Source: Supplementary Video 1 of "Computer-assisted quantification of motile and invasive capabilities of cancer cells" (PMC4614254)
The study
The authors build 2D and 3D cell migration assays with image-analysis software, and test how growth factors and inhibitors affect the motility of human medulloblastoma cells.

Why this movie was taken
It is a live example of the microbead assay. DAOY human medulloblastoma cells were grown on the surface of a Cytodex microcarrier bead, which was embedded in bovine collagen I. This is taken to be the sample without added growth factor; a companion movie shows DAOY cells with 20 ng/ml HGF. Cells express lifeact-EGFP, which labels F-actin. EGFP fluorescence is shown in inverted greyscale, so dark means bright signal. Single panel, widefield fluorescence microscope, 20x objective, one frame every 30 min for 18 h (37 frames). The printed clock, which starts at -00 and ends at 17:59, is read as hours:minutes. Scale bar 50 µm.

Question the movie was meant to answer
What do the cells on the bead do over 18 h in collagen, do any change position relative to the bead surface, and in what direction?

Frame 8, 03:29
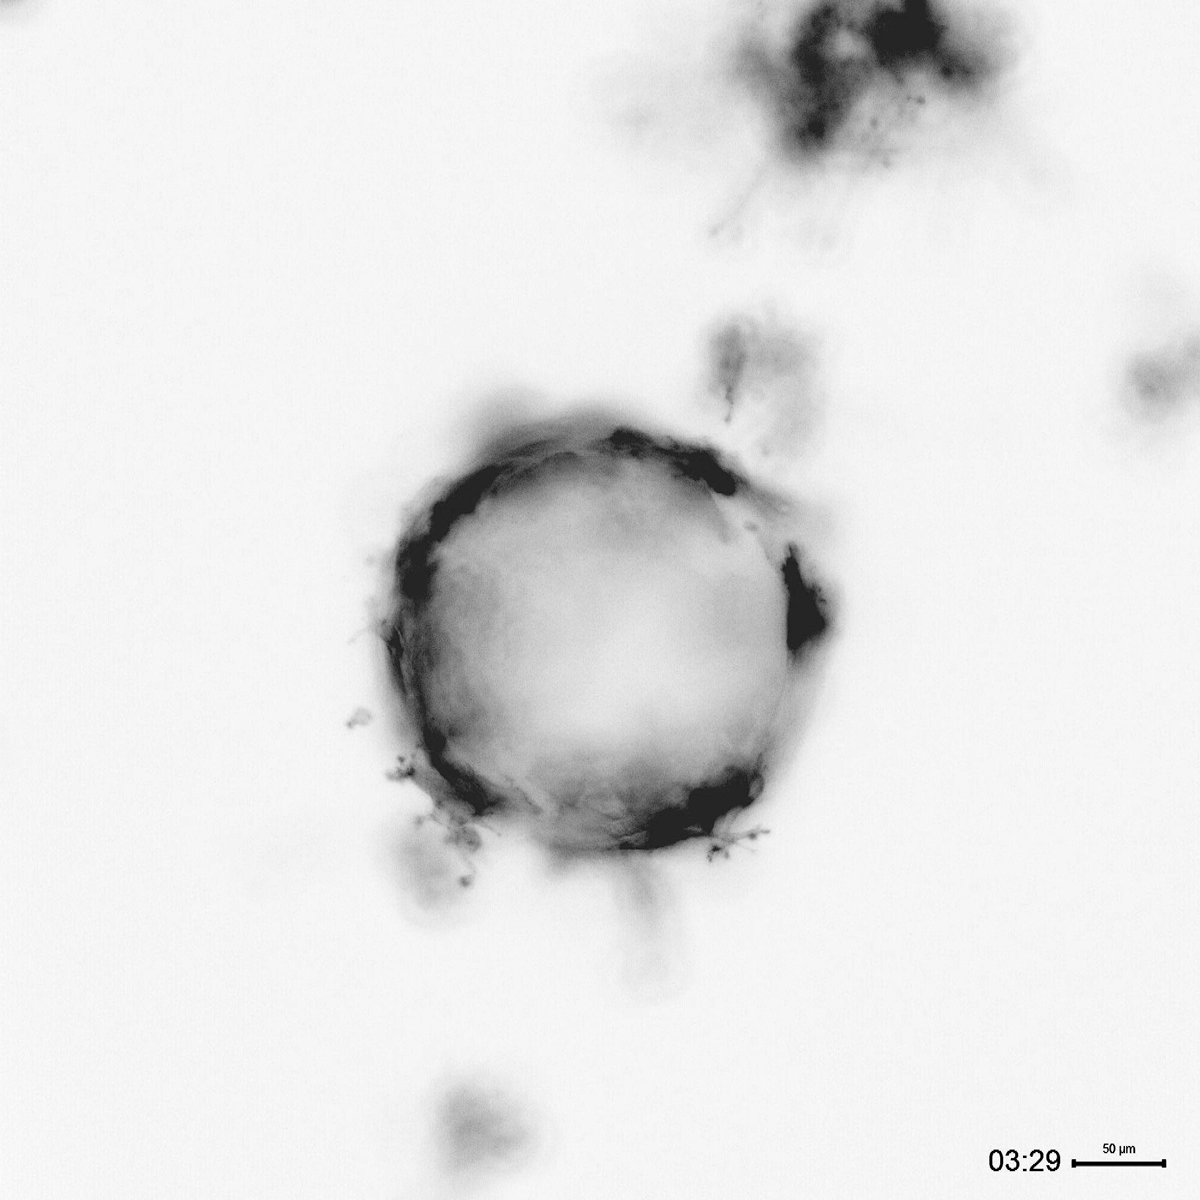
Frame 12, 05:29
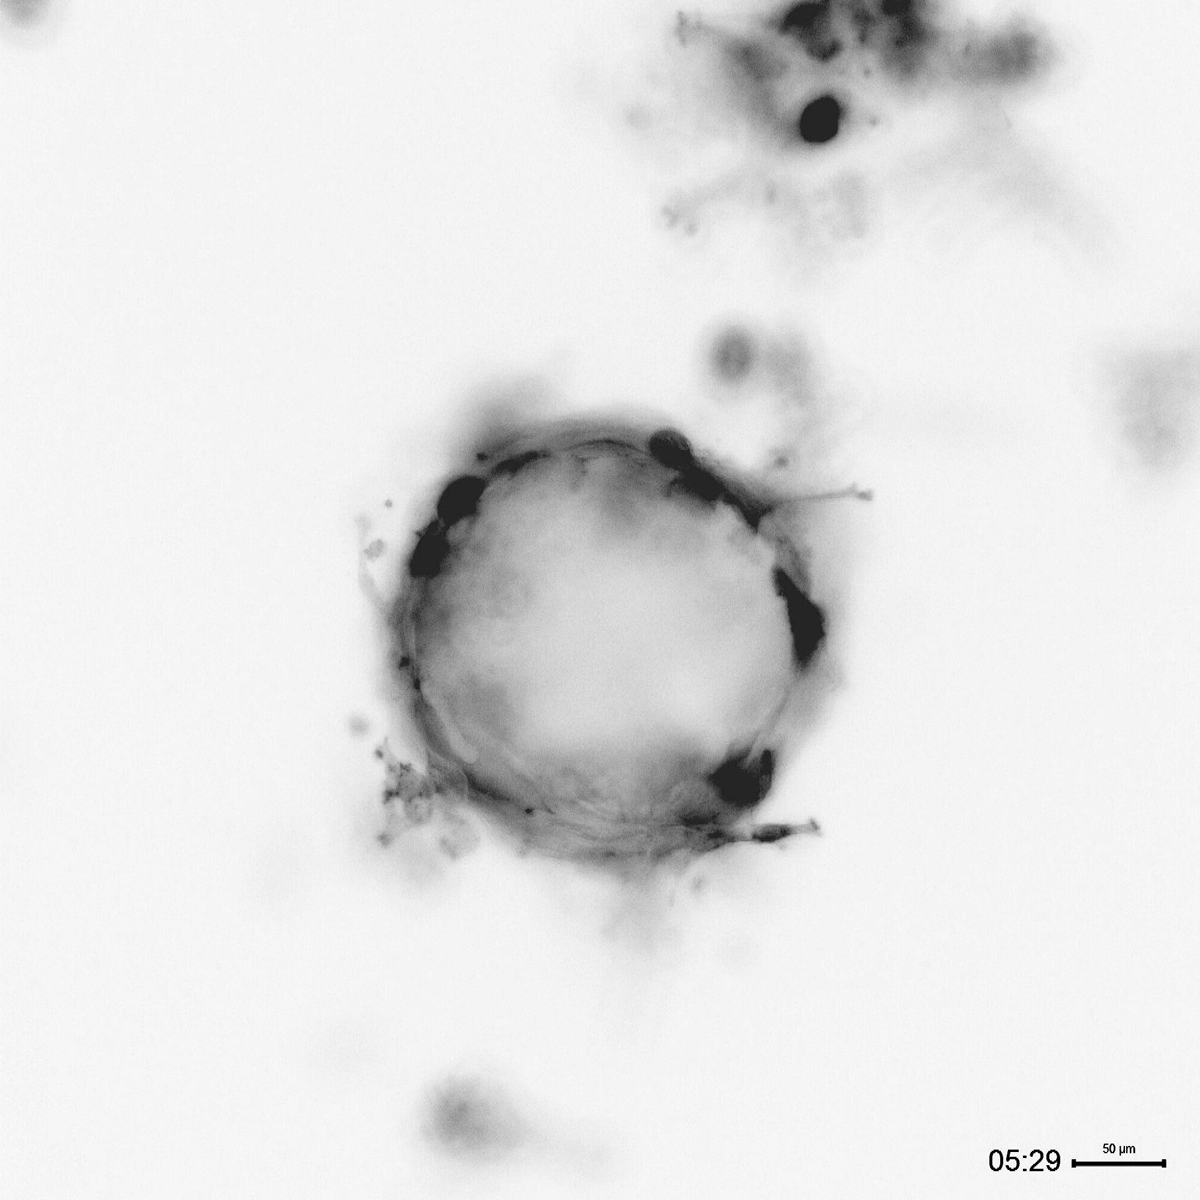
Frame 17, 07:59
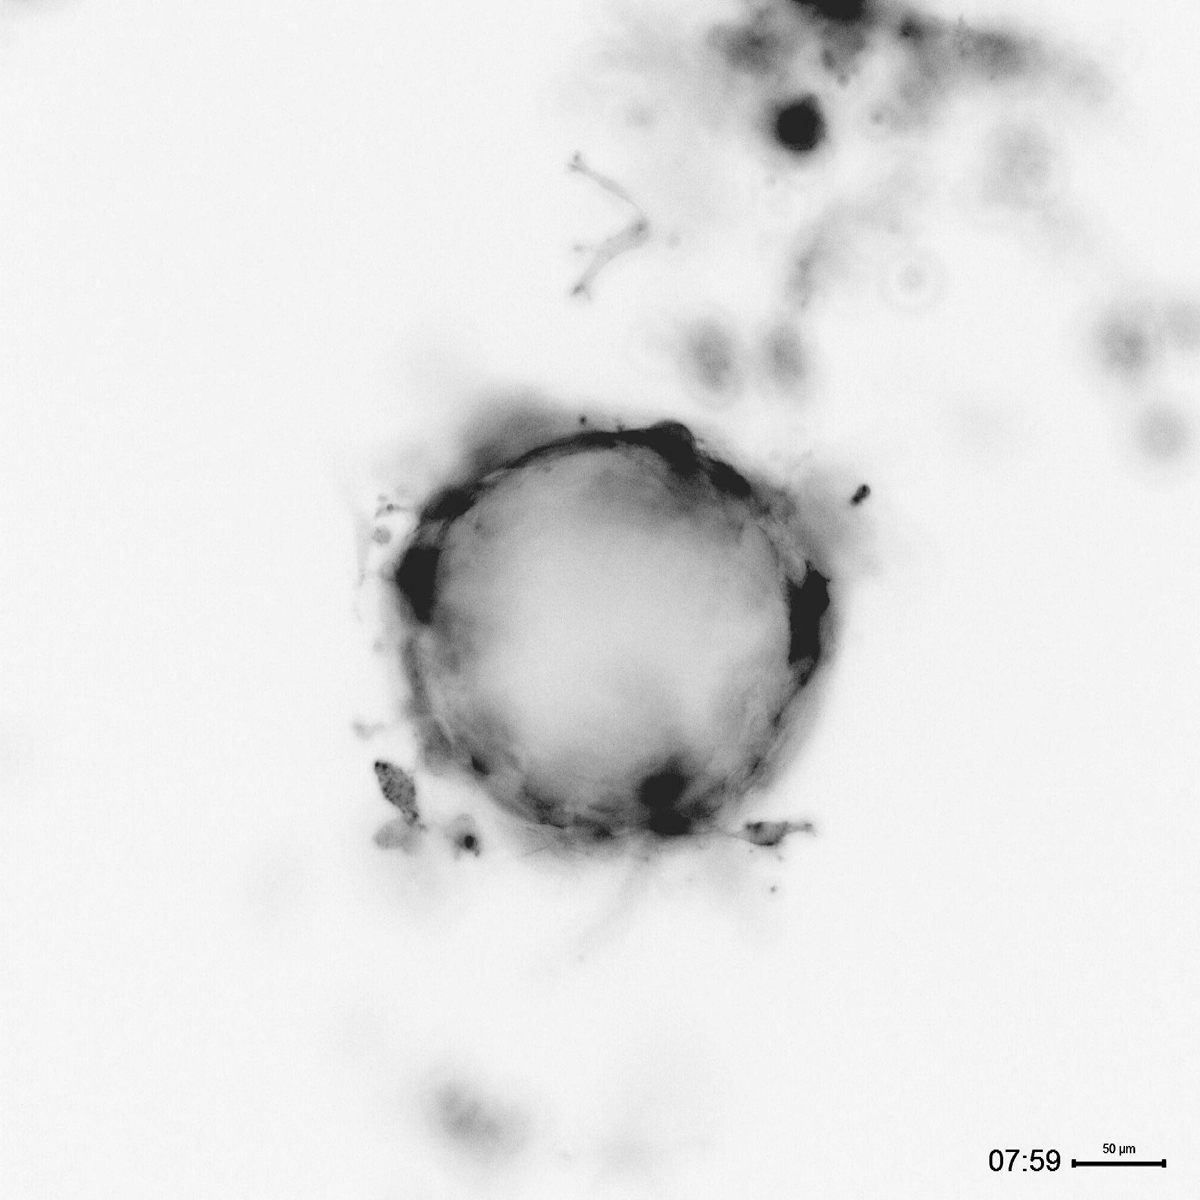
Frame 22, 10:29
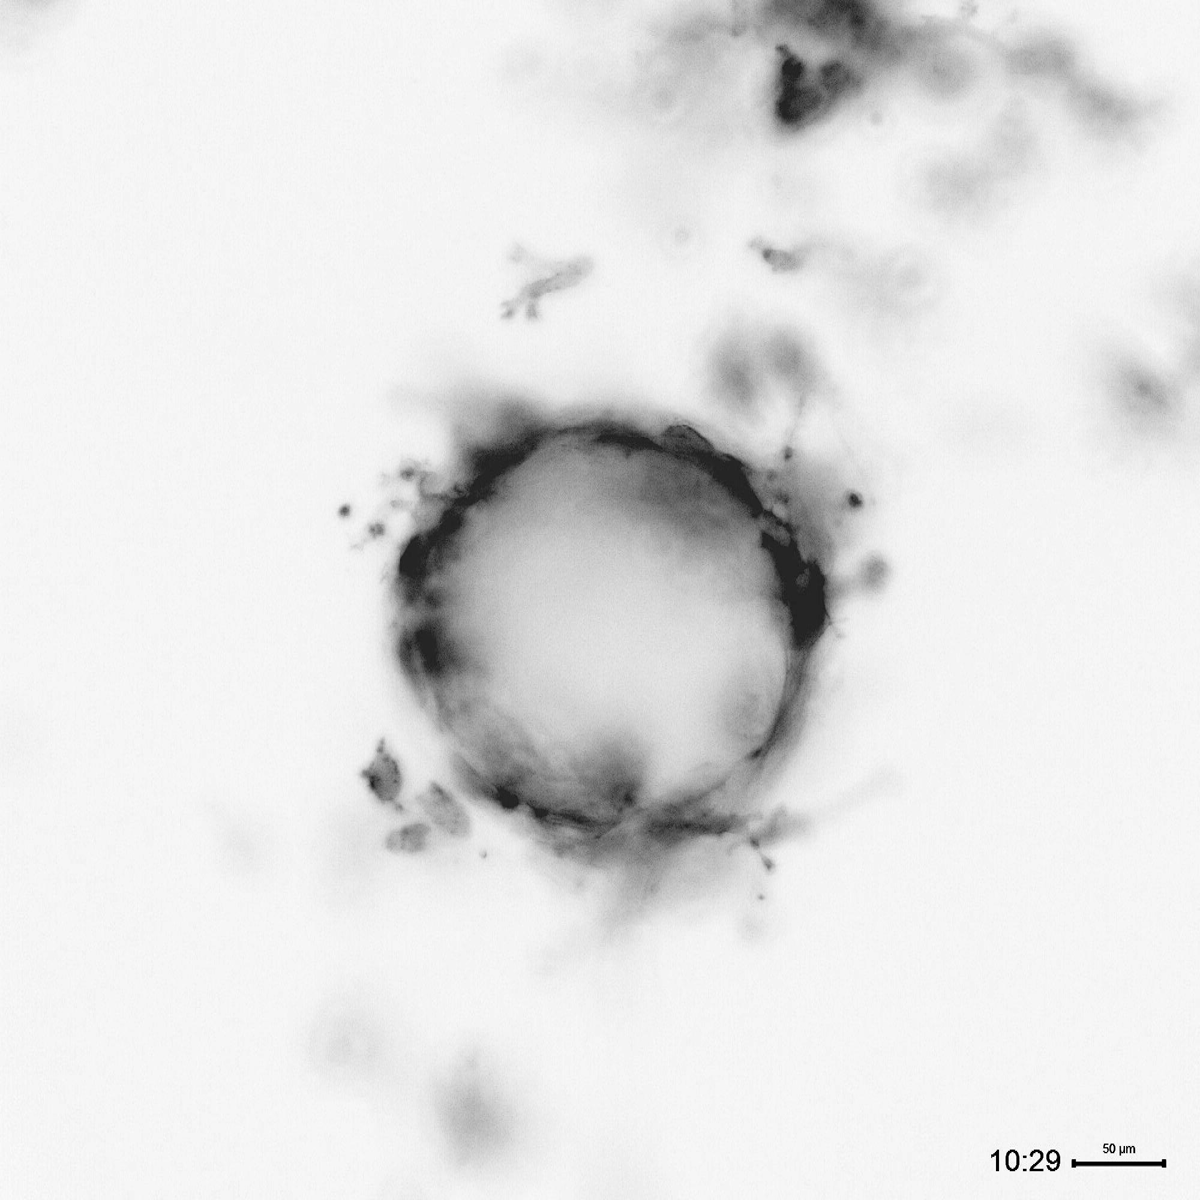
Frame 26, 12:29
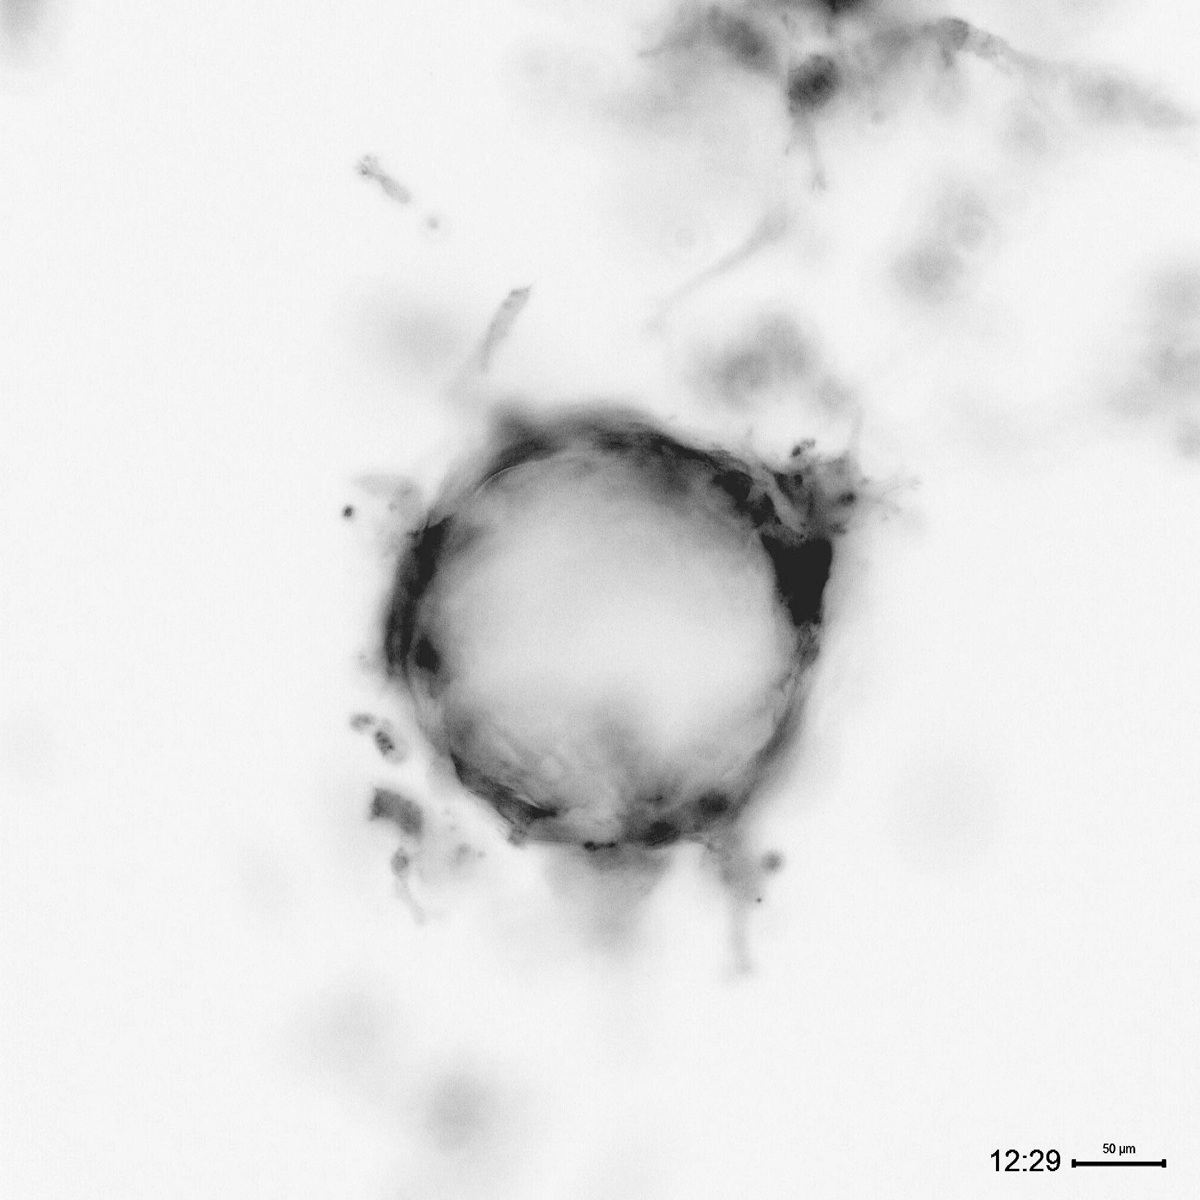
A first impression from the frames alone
Later outward advances arise where earlier protrusions left actin-rich remnants. Seen: a straight process crossed the collagen beside the bare gap and broke by frame 14, leaving its tip. From about frame 25 the ragged actin-rich front rises in that same sector. On the opposite flank, knobbed threads left dots by frames 17-22, and the body that separates in frames 32-33 lies right beside a persistent dot. Inference: early probing may prepare local exits by aligning or cutting collagen, or by depositing adhesive or signalling remnants. That would give the matrix a memory of failed attempts. Alternatively, these sectors simply contain the most active cells. Two sites on one bead could coincide by chance.

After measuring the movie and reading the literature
Shed cell pieces do not clearly mark exits
Tumour cells on a bead left small actin-rich pieces in the surrounding collagen, but only one of the two later advances said to arise beside such pieces did so, and there the cells were already spreading outward before the piece was left.

What the finding needs is, first, that later advances start at remnants more often than chance, and second, that remnants or altered collagen cause them. The second cannot be tested here: collagen is not imaged and nothing was perturbed. The first was tested and came out not significant in 6 of 6 movies.

At the two named sites the observation holds once. Upper right, a straight process crosses the collagen at frames 11-13, and a bright tip remains from frame 14. The ragged front reaches it at about frames 25-27. Yet a blurred veil in that sector was already spreading: its signal rises from 7 at frame 1 to 42 at frame 9, before the process, and to 83 by frame 21. So the late front continues an earlier advance. Even the break is unsure, since a faint filament reappears at frame 15.

On the left flank, dots persist, but the named body is already out of the bead at frame 30, 54 um from the long-lived dot. It comes within 34 um and then recedes. By eye it leaves about 70 um away. It is blurred while the dot is sharp, so depth may separate them further.

Several measurements speak against my reading. The veil in the left dot sector doubles after the dots appear, from 34 to 74. At lower right, a cell exits past a dot present from about frame 17. In the main movie 7 of 10 early-active but quiet bins later fill, against 14 of 27 early-silent ones. Four of five other movies give weak positive partial correlations, two with p near 0.08, and early-late occupancy correlates in them. Against the finding, the lower-left sector, rich in fragments, declines from 56 to 38, and the bottom sector rises to 73. Early structure covered 77% of angles, so matches come cheaply.

I favour persistent activity of the same local cells, about 65%, with coincidence and projection about 20%. This is inference: cells cannot be identified in one blurred plane without nuclei. A strong memory effect would probably have been seen, since an implanted one was found in 11 of 14 runs in this movie and 14 of 14 in each other; a weak one would not.

The paper reports outward mesenchymal movement, collagen tethering, degradation and tunnels, and end-point distances, not site memory. Memory through deposited trails is published for breast cancer cells and footprints for MDCK cells; probing before invasion is published too. No new effect is established here.

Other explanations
Coincidence in a crowded perimeter plus projection, about 20% as sole account. For: 77% bin coverage; left body blurred and starts well away from the dot. Against: the upper-right front runs into the very tip left there.
Collagen altered by early probing, about 10%. For: Fig S2 shows fibre tethering, degradation and a tunnel around DAOY cells; left rise after dots; lower-right exit past a dot. Against: memory test 0 of 6 significant; upper-right advance precedes the break. Collagen is not imaged in this movie.
Remnants themselves attract cells, about 3%. For: left body moves from 54 to 34 um of dot A. Against: it then recedes to 43-47 um.
Focus change alone, about 2%: may explain the vanished shaft (filament again at frame 15), not the stationary dots.

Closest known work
Nearest opened: PMC9091308 (passages): MCF10CA breast cancer cells leave trails of hyaluronan and vesicles from protrusions, and followers use them; the authors report similar trails in 3D. Same: protrusion remnants as guides. Differs: perturbed and tracked there; here one bead, no test of cause.
PMC8257581 (passages): MDCK cells on patterned 1D/2D surfaces leave footprints that bias later paths. Same memory idea; not collagen, not failed protrusions.
PMC10605924 (passages): spheroid cells extend and retract long protrusions before invading collagen. Same order of events; no remnant role.
PMC4614254 (source, passages): same assay, tunnels and degradation, no site memory.
PMC9110550, PMC10729874 (abstracts only): migration in collagen channels or microtracks.
Left as new: nothing established; only the untested idea that a failed 3D protrusion marks a later exit.

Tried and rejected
Early-versus-gain test (main r=-0.46; others -0.55, 0.29, -0.59, -0.33, -0.09): biased negative because the early value is subtracted, so replaced by the partial test in a check. UW228 control (r=0.29, p=0.067) was the one positive gain. Its adjacent-epoch control passed in 2 of 5 other movies only.
Quiet-middle bins, main: later structure in 7/10 early-active and 14/27 early-silent bins, which leans toward the finding but the bins are not independent; the other movies have too few early-active bins to use, 0 to 5.
The synthetic control adds an effect as large as the late signal's own spread, so it shows power for strong effects only.
First left-body tracker locked onto the bead edge; the second is restricted to x<352, with box-edge values at frames 27-28 and two blobs at frames 33, 36, 37.
Fitted bead centre wanders by up to about 27 px, so a fixed centre was used. Bright regions clip to the same dark level, so thickness was not measured. The early-silent right sector, 2-38 deg, later holds a blurred body 60-120 px out, an exit-like event without an early remnant; its origin is unknown.

